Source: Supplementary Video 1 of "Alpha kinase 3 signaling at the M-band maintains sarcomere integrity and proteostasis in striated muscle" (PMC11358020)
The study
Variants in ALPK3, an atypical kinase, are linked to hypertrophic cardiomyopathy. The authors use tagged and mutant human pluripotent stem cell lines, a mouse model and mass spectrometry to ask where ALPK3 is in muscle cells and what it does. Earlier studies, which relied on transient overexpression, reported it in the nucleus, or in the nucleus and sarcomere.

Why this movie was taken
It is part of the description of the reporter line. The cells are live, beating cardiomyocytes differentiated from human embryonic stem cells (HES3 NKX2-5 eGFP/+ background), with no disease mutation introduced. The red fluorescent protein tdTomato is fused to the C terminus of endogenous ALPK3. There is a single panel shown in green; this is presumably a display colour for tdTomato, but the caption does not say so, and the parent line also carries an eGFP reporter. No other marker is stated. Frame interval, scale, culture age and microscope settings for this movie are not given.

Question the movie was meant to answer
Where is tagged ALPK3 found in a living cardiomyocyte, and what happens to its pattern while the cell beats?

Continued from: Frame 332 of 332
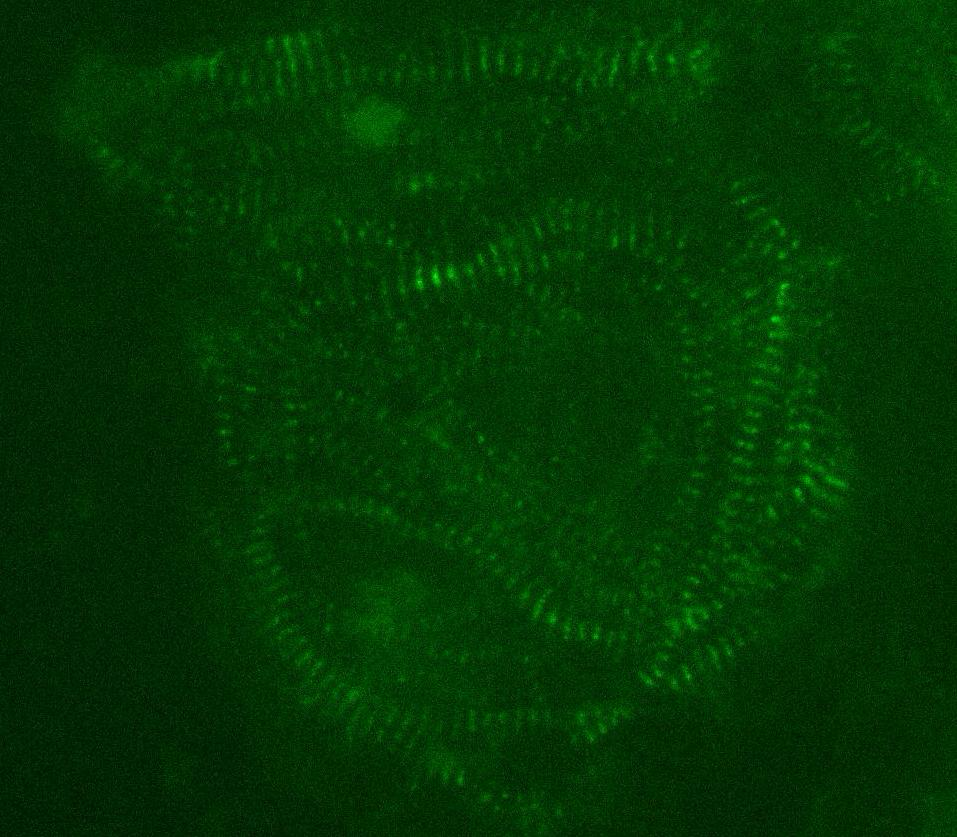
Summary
These stem-cell-derived cardiomyocytes shorten through sarcomeres, in which calcium lets myosin pull actin and the Z-discs toward the M-band. Relaxation follows calcium removal, with titin and stretched attachments helping restore length. The frames show the mechanics; calcium and cross-bridge activity are inferred.

The cells were already shortened in frame 1: the contracted state around frames 254-258 closely reproduces its fibril layout. They were relaxing by frame 25, overextended by frame 44 and back at resting length by about frame 76. They then rested until about frame 241 and shortened by about 7% within some 13 frames. They held that state until about frame 276, passed resting length again near frame 291, overshot until about frame 304 and had nearly settled by frame 332. One relaxation thus followed the other by roughly 260 frames; without a frame interval, the beating rate is unknown. Relaxation was not uniform: neighbouring sarcomeres yielded one group after another, and the cell beside the upper one relaxed later.

Throughout, tagged ALPK3 stayed in one narrow bar per visible repeat and travelled with the myofibrils. The gradual dimming is probably bleaching.

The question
The movie answers this partly. If the displayed signal is tdTomato, tagged ALPK3 is clearly concentrated at a repeating sarcomeric site, and it stays there in contraction (frames 1, 254), relaxation (25–44, 296–332) and rest (86–212). Bars draw together or move apart with the fibrils, and those blurred during buckling are ordered again by frame 332, with no visible cytoplasmic release or beat-linked nuclear gain.

The movie does not show whether the bars are at the M-band or Z-disc, because there is no second marker. In other work, transfected tagged ALPK3 lay at the M-band and nuclear envelope of stem-cell cardiomyocytes (PMC9698156). Nor does the movie exclude a steady nuclear pool: the smooth oval in the upper cell could be ALPK3, eGFP or out-of-focus light, and it may not be a nucleus.

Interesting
1. Sarcomeres in the upper cell's long fibril relax in sequence, and the order differs between the two relaxations. The group stretched by about a tenth near frame 286 was among the last to lengthen after frame 25, when it was still shortening. This resembles the sarcomere "give" of isolated myofibrils (PMC7932984) and the random beat-to-beat overextension of other stem-cell cardiomyocytes (PMC13574337). The changed order is fairly certain, but two relaxations cannot show randomness. Tracking many beats with a calcium indicator would test it.

2. Both relaxations overshoot resting length by about 3% and then retract by about the same amount. The stretch is concentrated in the sarcomeres facing the neighbour, and it peaks when the neighbour's bars are closest together, then ends as they spread. A late-relaxing neighbour probably pulls these sarcomeres out. The timing is fairly certain, but the mechanical link is not visible and elastic recoil may contribute. Separating the two cells, or imaging calcium in both, would test it.

3. The upper cell's oval dims less than the bars (about a quarter against more than a third from frame 86 to the end), roughly like the diffuse signal around it, and it is only about three bar spacings across. It may be a small nucleus or another body, holding parental eGFP or a separate ALPK3 pool. I am unsure, because focus and background could mislead. Spectral imaging, a DNA dye and the untagged parent line would test this.

